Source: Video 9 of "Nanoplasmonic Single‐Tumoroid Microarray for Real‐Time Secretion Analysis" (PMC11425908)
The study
The authors place single human colorectal cancer tumoroids, from the HCT116 line or from patients, in PDMS microwells on a gold nanohole biosensor. They record VEGF-A secretion spectroscopically and tumoroid size and movement by bright-field imaging, under normoxia, hypoxia, or hypoxia after drug pre-treatment.

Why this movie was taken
It is one of a series showing each tumoroid type in each condition. Here it is a tumoroid from patient NW, under hypoxia (1% oxygen), pre-treated with actinomycin D, a transcription inhibitor (1 µg/mL for one hour, then replaced by medium). Label-free bright-field, 10× objective, 37 °C. One panel: the central tumoroid well is joined through micropillar channels to a smaller detection well on each side. The pale vertical band is probably the spectrometer slit position. Frames are about 10 min apart; the printed clock runs from 0 to 20.71 h. Scale bar 100 µm.

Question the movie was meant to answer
How do the tumoroid's size, shape and position behave over the recording in this condition?

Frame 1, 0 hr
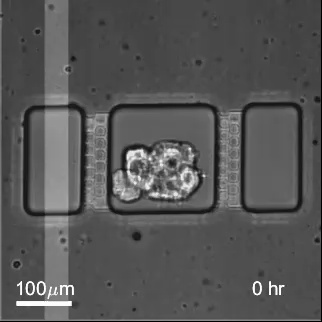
The tumoroid is a cluster of one patient's colorectal cancer cells, an epithelium normally held together by cell-cell junctions and often organised around fluid-filled lumens. In hypoxic tumour cells generally, HIF-1α escapes degradation and drives VEGFA transcription. Secreted VEGF-A can diffuse through the micropillar channels to the sensor in the cell-free side wells, while the cells stay in the central well.

Actinomycin D intercalates into DNA and stalls RNA polymerases, so it should blunt that response even if HIF-1α accumulates. Because it leaves DNA slowly, the block may outlast the one-hour pulse. Cells would then live on existing mRNA and protein, and loss of short-lived survival factors such as MCL-1 could push some into apoptosis. The recording asks whether the tumoroid grows, shrinks, reshapes or moves under this double stress.

At the start the tumoroid is still cohesive, about 160 by 110 µm, with a sharp, mostly smooth outline and almost no shed cells beyond one speck at its edge. It is multilobed: several bright-rimmed rounded compartments with darker centres, possibly small lumens, make up the main mass, and a paler lobe adjoins it near the well wall, perhaps a loosely joined second cluster. Bright-field contrast alone cannot show whether its cells are all viable or still transcribing.

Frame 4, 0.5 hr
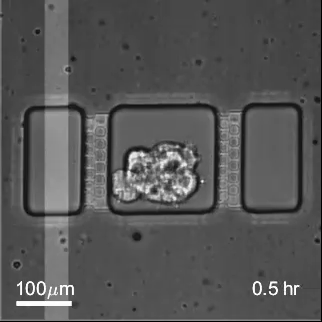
The tumoroid is reshaping as one cohesive body: over half an hour the main mass draws in by roughly 5-10 µm on the side facing away from the paler lobe, while the lobe keeps its place by the wall. Its cells are probably pulling on one another through actomyosin cortices coupled by junctions, machinery already made and so able to run with transcription blocked.

Inside, the rounded compartments lose definition. The rimmed one at the far edge holds its ring at first, then blurs, while the dark centre of the mass persists and looks broader. Cells may be rearranging around these spaces, but a slight roll or focus change of a thick cluster would look similar, so lumen collapse is not established.

The upper far edge turns from smooth to knobbly late in the interval, perhaps as surface cells round up or bleb. That could be early stress, but few if any cells have detached, so widespread death is not evident.

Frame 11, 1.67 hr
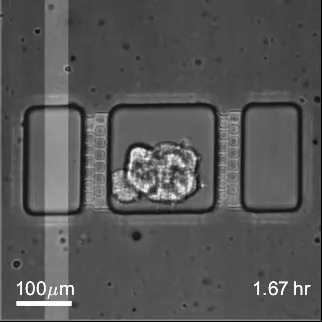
The tumoroid keeps its overall size while its cells rearrange inside it, so this is reshaping rather than growth or net shrinkage. The compartment next to the paler lobe becomes a distinct rounded unit: a notch deepens at its base by about 1 h, then a bright rim closes around it as its top bulges outward by roughly 5 µm. The cells there are probably tightening their shared surface through cortical tension, though rotation of that part could also expose a clearer edge.

The broad dark centre of the main mass breaks into smaller patches and has largely faded by 1.67 h. It was therefore less stable than I suggested; cells may be closing or shifting a lumen, or moving across it.

At the upper far edge, a small grainy tuft now projects beyond a tidier outline, probably blebs or a few damaged cells being extruded. Its small size and the intact mass suggest that junctions still hold, with no sign of widespread death.

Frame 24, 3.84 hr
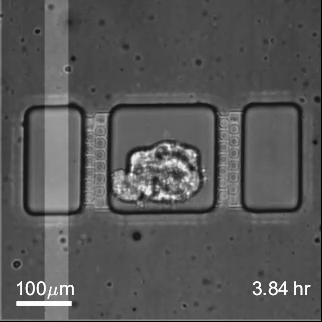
The tumoroid's lobes are merging into one more continuous mass, while its overall footprint stays near 160 by 110 µm. The rounded compartment beside the paler lobe stays distinct until about 2.3 h. Its inner border then breaks up, its top sinks several µm, and the cleft separating it from the main mass becomes shallower, so the separate unit I described was transient. From about 3.2 h the border with the paler lobe also blurs. Cells are probably enlarging cadherin contacts while cortical tension reduces exposed surface, as in coalescing aggregates elsewhere; overlap or rolling in depth could also hide these borders.

A dark crescent beneath the upper surface persists and thickens, perhaps a cleft or lumen between an outer cell layer and the core.

The grainy tuft shrinks along the upper surface and is gone by about 3.2 h. From 3.34 h a faint fragment roughly 10 µm across stands clear of the upper surface, and another small clump sits below the cleft beside the lobe. The tumoroid is probably shedding debris or a damaged cell or two, though the fragment cannot be traced to the tuft. Cohesion is intact; none of this says whether transcription has recovered.

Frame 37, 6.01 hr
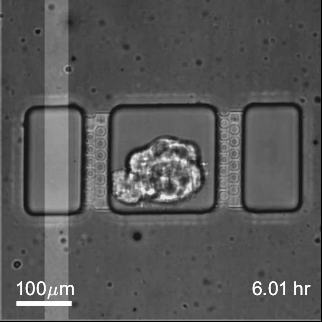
The tumoroid is separating again into rounded domains, so the merging I described at 3.84 h was partial or only apparent. In the main mass, the arc that already bordered the core extends from about 5 h into a nearly complete bright rim around a patchy, darker interior. By 6 h a notch on the far side divides this rounded unit from a cap of cells above it. The cells may be organising an outer layer around a core or lumen, but bright-field cannot distinguish fluid from packed cells.

The cap holds its height until about 5 h, then rises by roughly 8 µm, while its shoulder toward the paler lobe becomes sloped. The lobe stays by the wall. The slightly larger footprint could reflect lumen filling, cell rearrangement or rolling; two hours is short for growth by division.

The faint fragment above the upper surface drifts about 30 µm toward the far side by 4.84 h and is out of view by about 5.2 h, so it was loose or only weakly attached. The outline is smoother and few specks remain outside, so cohesion persists without visible disintegration. Active reshaping argues for living cells, but not for restored transcription.

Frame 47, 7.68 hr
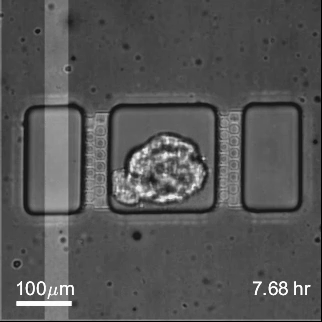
The tumoroid's main mass is rounding up into one body as the cap and the core beneath it lose their separation, so the outer layer around a core that I suggested at 6 h was not a lasting structure. The core's bright rim persists to about 6.35 h, blurs by 6.5 h and is broken up by 6.85 h. The far-side notch then shrinks to a small dark pit, and the stepped shoulder toward the paler lobe fills into a smoother slope. Cells are probably extending their shared contacts while cortical tension smooths the free surface; a roll that brings another face into view could also erase the rim.

The top and far edge each move outward by about 5 µm, giving a modestly larger footprint. This could reflect spreading, flattening or swelling, and does not show proliferation. The paler lobe stays by the wall but exposes less of itself, perhaps because the main mass is pressing against or overlapping it.

Only a few specks lie at the far edge, so cohesion holds without visible disintegration nearly 8 h into the recording.

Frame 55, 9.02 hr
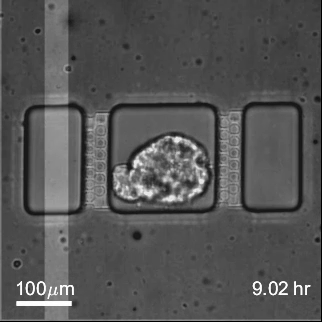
The tumoroid continues to consolidate its main mass, then turns and shifts abruptly as a connected body. By about 8.35 h the remaining dark crescent under its upper surface has broken into patches and the interior looks more evenly granular. Cells may be closing that cleft as they pack together, though a change in depth could also blur it. The shoulder toward the paler lobe smooths into a continuous arc.

The far-side pit becomes a rounded dark spot roughly 10 µm wide, then lies at the edge inside a bright arc by 9.02 h. It could be an infolding, a small lumen or a rounded cell.

Between 8.85 and 9.02 h the whole body turns by about 5° in the plane of view and moves about 5 µm toward the far wall. The paler lobe rises roughly 8 µm along its wall, exposing more of itself and deepening the cleft, while cells on the far side move slightly down and outward. Because grains across the interior move together, this is a turn of a mechanically coupled cluster rather than growth. Released tension at a contact with the well probably lets it go, but passive slipping would look the same. The lobe's reduced exposure at 7.68 h was therefore not stable engulfment. Shedding remains minimal.

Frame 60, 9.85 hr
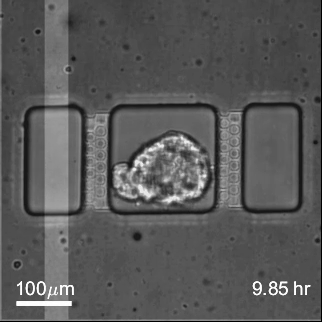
The tumoroid holds the position it reached in the abrupt shift while its cells smooth the far edge and draw the top into a low peak. The dark spot at that edge fades by about 9.2 h, and by 9.35 h the outline there is continuous. Such quick loss favours a shallow infolding closing over, or a feature turning out of view, rather than a stable lumen.

From about 9.5 h the apex rises by roughly 5 µm and gains a thin, pale-edged cap, while the shoulder toward the paler lobe straightens into a slope. One or a few surface cells may be bulging or blebbing there, though a tilt could expose the same profile.

The interior becomes more evenly granular inside a bright, beaded periphery. That could mean tighter packing or a developing outer layer, but earlier rims proved transient. The lobe and its cleft persist, so the two parts stay connected without fusing. A little grainy material lies along the lower margin, with no widespread shedding.

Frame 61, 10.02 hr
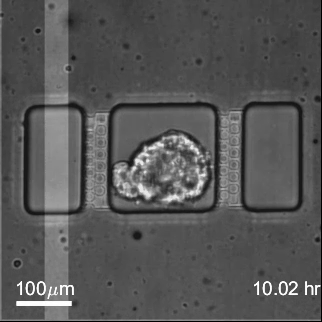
The tumoroid keeps its shape and place over these ten minutes; the one clear change is at its upper far edge, where the surface layer roughens. The smooth, dark-bordered outline there breaks into a small grainy cluster of knobs reaching toward the well wall, next to a speck that was already outside. One or a few cells are probably blebbing or being pushed out, as may have happened with the earlier tuft near this edge. Apoptosis is possible after transcription block, but bright-field cannot separate it from reversible blebbing or from debris carried into view.

Inside, some dark patches in the upper and lower parts lighten while the rounded dark area near the lower far side stays, a change small enough to come from focus. The low peak and the cleft beside the paler lobe persist. The whole tumoroid's slight upward displacement matches that of the wells, so it is not migration.

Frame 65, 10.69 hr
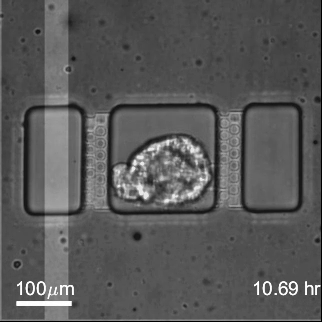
The tumoroid's surface layer roughens briefly, then becomes smooth again, so the knobs at the upper far edge do not lead to visible breakup. They stand out most at 10.19 h as a ragged tuft, shrink by 10.35 h, and are replaced by a nearly continuous outline by 10.69 h. No comparable cluster is left beside the edge, which favours blebs being retracted or protruding cells being drawn back over completed extrusion, though the tuft could also have turned out of view.

The low peak flattens by about 6 µm into a broad arc, so it too was transient; cortical tension is probably rounding the free surface.

Beneath the upper far surface, a dark band forms from about 10.2 h and lengthens, while the rounded dark area lower down fades. Cells may be opening a cleft under the outer layer, but a small roll would explain both changes together. The paler lobe and its cleft persist, with cohesion intact and no net growth.

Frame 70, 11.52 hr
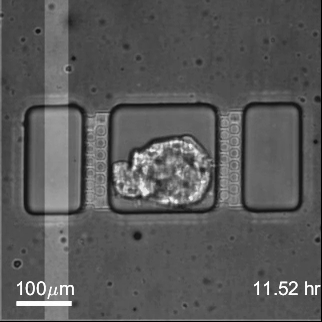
The tumoroid's surface cells lose their shared rounded contour, so the smooth arc at 10.69 h was another temporary state. The shoulder toward the paler lobe becomes stepped from about 11.02-11.19 h, then sharpens into a corner projecting roughly 8-10 µm by 11.52 h, while the cleft below deepens. A small group of cells is probably rounding up or contracting apart from its neighbours, which suggests that surface tension is uneven, although a roll could turn a different profile into view.

At the upper far surface, a smooth, pale crescent starts to show at 11.35 h and stands clear by 11.52 h. It lacks the granular texture of the mass beneath, which fits a large bleb or a thin cell flap. Blebbing can be reversible or apoptotic, and a similar cap at 9.85 h did not last.

The dark band beneath this surface persists but becomes patchier, and a dark spot appears at the far edge by 11.19 h. The footprint barely changes, with no widespread shedding.

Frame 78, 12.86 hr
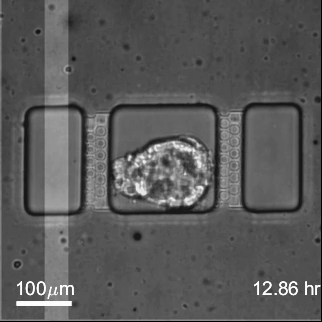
The tumoroid rounds up again as its surface cells draw in the corner that projected beside the paler lobe. The corner shrinks by 12.02 h to a small bright bead, probably a bleb or a damaged cell left on the surface. By 12.19 h the shoulder is a slope, and the bead then sinks toward the cleft and fades. Meanwhile the lobe's top rises by roughly 10 µm and the cleft becomes shallow, which fits cells extending contacts under cortical tension, although earlier mergers here reversed.

The pale crescent on the upper far surface peaks into a knob at 11.69 h, then flattens into a thin strip that remains for about an hour with a dark gap beneath. That persistence favours a cell flap or partly detached surface layer over a brief bleb.

A bright periphery now surrounds most of a core with broad dark patches, perhaps clefts, small lumens or dying cells; a roll could also reveal these. The footprint is nearly unchanged, with cohesion intact.

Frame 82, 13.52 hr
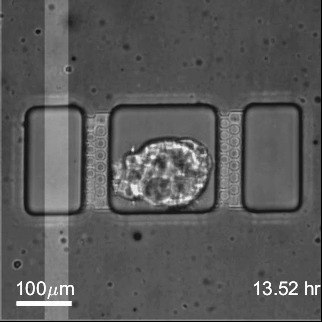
The tumoroid's main mass rounds up while the paler lobe separates from it again, so the shallow cleft at 12.86 h was another temporary contact. The shoulder above the cleft swells outward by roughly 5-8 µm, mostly by 13.19 h. By 13.36 h it drops steeply toward the lobe, whose top sinks and looks fainter, and by 13.52 h a sharper border runs down between the two. Cortical tension is probably rounding the larger group faster than its contacts with the lobe can hold, although a roll could also lower the lobe out of focus.

Inside, the broad dark patches resolve into three or four rounded domains divided by pale walls. These could be small lumens or packed cell groups, and similar compartments have faded before.

A ragged tuft at the far edge at 13.02 h gives way to a smooth outline by 13.19 h, which again favours retracted blebs over disintegration. The upper far flap persists and, by 13.52 h, seems continuous with a thin pale layer down the far side. The footprint shows no net growth.

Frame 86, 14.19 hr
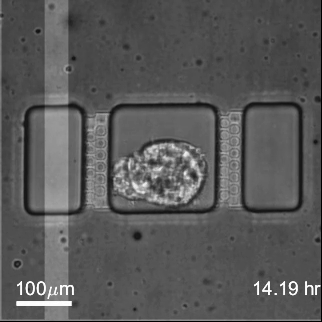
The tumoroid's outline contracts sharply: its far edge pulls back about 10 µm, mostly between 13.69 and 13.86 h, its top settles slightly, and its projected area falls by about 8% within half an hour. Cortical contraction may pack the cells more tightly. In the same ten minutes, however, much of the grain inside the main mass changes too much to follow, and by 14.03 h the body has shifted about 4 µm back toward the far wall. A roll that brings another face into view therefore probably contributes, and the smaller outline is not evidence of cell loss.

The paler lobe meanwhile regains a rounded, well-defined outline beside the wall and rises against the shoulder. Its fading at 13.52 h was therefore probably a change of depth or tilt rather than progressive separation. The border between the two remains.

The rounded interior domains persist to 13.86 h, then break into finer patches, so they were not stable lumens. One dark spot remains under a bright arc at the far side.

The upper far flap, clear until 13.86 h, sinks into the outline and leaves small knobs by 14.19 h, probably blebs or damaged surface cells. Few pieces detach, so cohesion still holds.

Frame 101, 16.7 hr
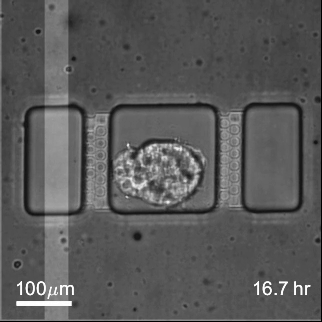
The tumoroid's paler lobe rounds up into a fuller body beside a main mass that barely changes in size. The lobe's top rises by roughly 10-13 µm, mostly by 15.03 h, and several rounded units about 15 µm across become distinct in it. One near its lower margin lasts to 16.7 h, suggesting swollen cells or small lumens; tilting of the lobe into focus could contribute.

At the junction, surface cells put out a narrow stalk with a bright tip by 15.03 h. It stands for nearly an hour, then shrinks to beads by 16.36 h, leaving one on the lobe and an open dark cleft. This is probably a persistent bleb or a cell being extruded; either fits stress, but apoptosis is not established.

The upper far knobs smooth by 15.03 h, then a pale flap reappears and stands clear by 16.7 h, so the earlier flap had probably turned or folded rather than been lost. Cohesion holds, without net growth.

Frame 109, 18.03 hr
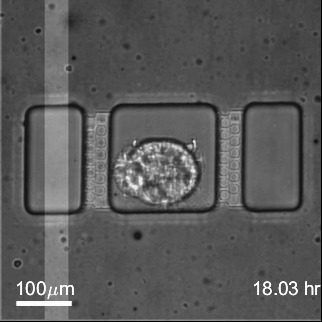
The tumoroid is compacting again: its main mass rounds up while the cleft beside the paler lobe closes. The far edge draws in by roughly 5-7 µm, mostly by 17.2 h, and the bead on the lobe moves about 10 µm toward the shoulder as the gap narrows. Cortical tension and widening cell contacts probably pull the two parts together, although earlier mergers here reversed. From 17.2 h the whole body also rocks, shifting 2-4 µm toward the lobe's wall and back several times between successive views. This suggests intermittent pulling or slipping at its contacts rather than one steady contraction.

At the upper far surface, the small knobs give way by 17.2 h to a bright projection that stands for the rest of the interval and sharpens into a thin fork. It could be a damaged cell being extruded or the folded edge of the pale flap. The flap loses its grainy edge as the projection persists, leaving faint, smooth arcs that stand off the far side from 17.2 h, perhaps a thin membrane or bleb.

In the lobe, the rounded unit near its lower margin lasts to 17.53 h, then loses its outline, so it was not stable. Another at the junction keeps a bright rim around a dark centre, perhaps a small lumen or swollen cell. Cohesion holds.

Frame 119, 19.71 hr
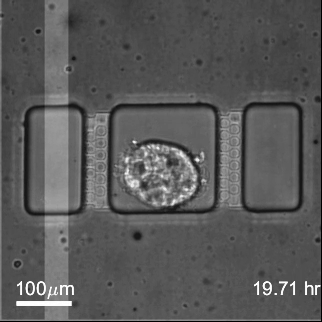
The tumoroid's main body turns within its well while its paler lobe draws into it, leaving one dense ovoid about 130 µm wide instead of 150. Grains across the interior rotate together by about 15° in the plane of view, mostly after 18.5 h: the upper far side sinks while the lobe side lifts. Between 18.53 and 18.87 h the lobe's dense edge pulls roughly 10 µm or more off the wall, leaving a thin, pale fringe. Such a coherent turn shows that the cells are still mechanically coupled. Their own pulling on the well could drive it, but passive slipping could too, and a turning lobe may be foreshortened, so the smaller outline does not show cell loss.

The turn helps flatten the upper far shoulder into a slope from 18.87 h and carries its forked projection down by about 25 µm as it breaks into beads. The bead at the junction barely moves, so it probably sits on a loose surface layer that does not follow the core. On the far side, the smooth arcs widen from 18.87 h into a pale, whiskered layer with rounded outlines by 19.71 h, perhaps large blebs or swollen, damaged cells.

The bright-rimmed unit at the junction breaks up by 18.87 h, so it was not a lasting lumen; two darker pockets are distinct by 19.71 h. Surface stress is probably increasing, but the core remains cohesive.

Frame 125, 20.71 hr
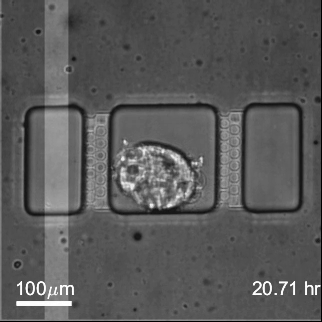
The tumoroid shifts back toward the paler lobe's wall as a connected body, so the withdrawal at 19.71 h was partly reversible. Its turning slows and stops by 20.37 h; then its lobe-side pocket, bright corner and far edge all move about 8-10 µm with almost no further rotation. Contraction and release, or slipping against the lower well wall, could move it this fast.

On the far side, the rounded outlines already present sharpen from about 20.2 h into smooth bubbles roughly 15-20 µm across. They probably are large blebs or swollen, damaged cells, consistent with stress after transcription block, but not proof of apoptosis. The forked projection beside them hardly moves sideways, so this loose layer may be partly uncoupled from the core.

The lobe-side pocket persists and gains a clearer rim, perhaps a small lumen or swollen cell; the other pocket becomes more diffuse.

Over nearly 21 h, the tumoroid repeatedly reshapes, turns and shifts locally, without sustained growth or breakup. Persistent cohesion does not establish viability throughout or reveal how much VEGF-A it secretes.

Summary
The tumoroid is a junction-coupled cluster of colorectal cancer cells under two stresses: hypoxia, which normally induces VEGFA transcription, and actinomycin D, which should block it. Movement can continue on existing actomyosin and adhesion proteins, provided cells keep their ATP.

At 0 h the cluster is multilobed, about 160 by 110 µm. Between 2 and 6 h its lobes appear to merge and separate again, and a small fragment drifts off its upper surface. From 6 h the main mass rounds up and its projected outline enlarges, to about 180 by 120 µm at 13 h, roughly a third more area than at the start; small steps that I had called no net growth add up to a real, temporary expansion. Between 13.5 and 14 h the outline loses about 8% of its area. Until 18 h the paler lobe repeatedly joins and parts from the mass, while surface tufts and flaps come and go. After 18.5 h the lobe draws in and the body turns by about 15°, leaving a dense ovoid about 140 by 120 µm with clear bubbles on its far side. Cortical tension probably drives the rounding, though rolling out of the plane contributes an unknown share.

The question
The movie answers this partly. Size: the projected outline expands until about 13 h, then shrinks to within about 10% of its starting area, so there is no sustained growth (0, 12.86, 14.19, 20.71 h). Shape: a lobed cluster becomes a compact ovoid, with many reversals (0, 6.01, 14.19, 20.71 h). Position: the tumoroid stays in the central well, shifting by about 5-10 µm at a time; it turns in plane by about 5° at 9.02 h and about 15° between 18 and 20 h, and ends with its lower margin against a well wall. Volume, viability and rolling in depth cannot be resolved in one bright-field plane.

Companion movies limit what can be blamed on the drug. The same patient's tumoroids without drug also gather rounded cells on their surface, in normoxia and hypoxia (Supplemental Videos 7 and 8). The hypoxic one also enlarges, stays larger than at its start at 18 h, and travels about 40 µm in its well. So surface knobs and expansion are not specific to actinomycin D. Less travel and late compaction might be, but with one tumoroid per condition, differing in starting shape, that is only a guess.

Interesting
The outline expands and then compacts. Cells may first spread or swell, then contract or lose volume; flattening or rolling could mimic both. I am confident of the outline change, but not of volume. Confocal stacks with a membrane dye, with and without a ROCK or myosin inhibitor, would separate these.

Smooth arcs stand off the far side from about 17.2 h, where a pale flap had been, and become clear bubbles 15-20 µm across by 20.71 h. They could be large blebs of dying cells, or swollen viable cells. Their presence is clear; death is only a moderate guess. Annexin V, a caspase-3/7 reporter and propidium iodide, compared with untreated hypoxic tumoroids, would test it.

The body moves both in sudden steps (9.02 h, 13.69-14.03 h, after 20.37 h) and in a slower turn after 18.5 h, with grains across its core moving together. Human mammary organoids in collagen also rotate and move back and forth collectively (PMC10903482), but here passive slipping against the well is equally possible. Faster imaging with labelled nuclei, plus a myosin inhibitor, would distinguish them.

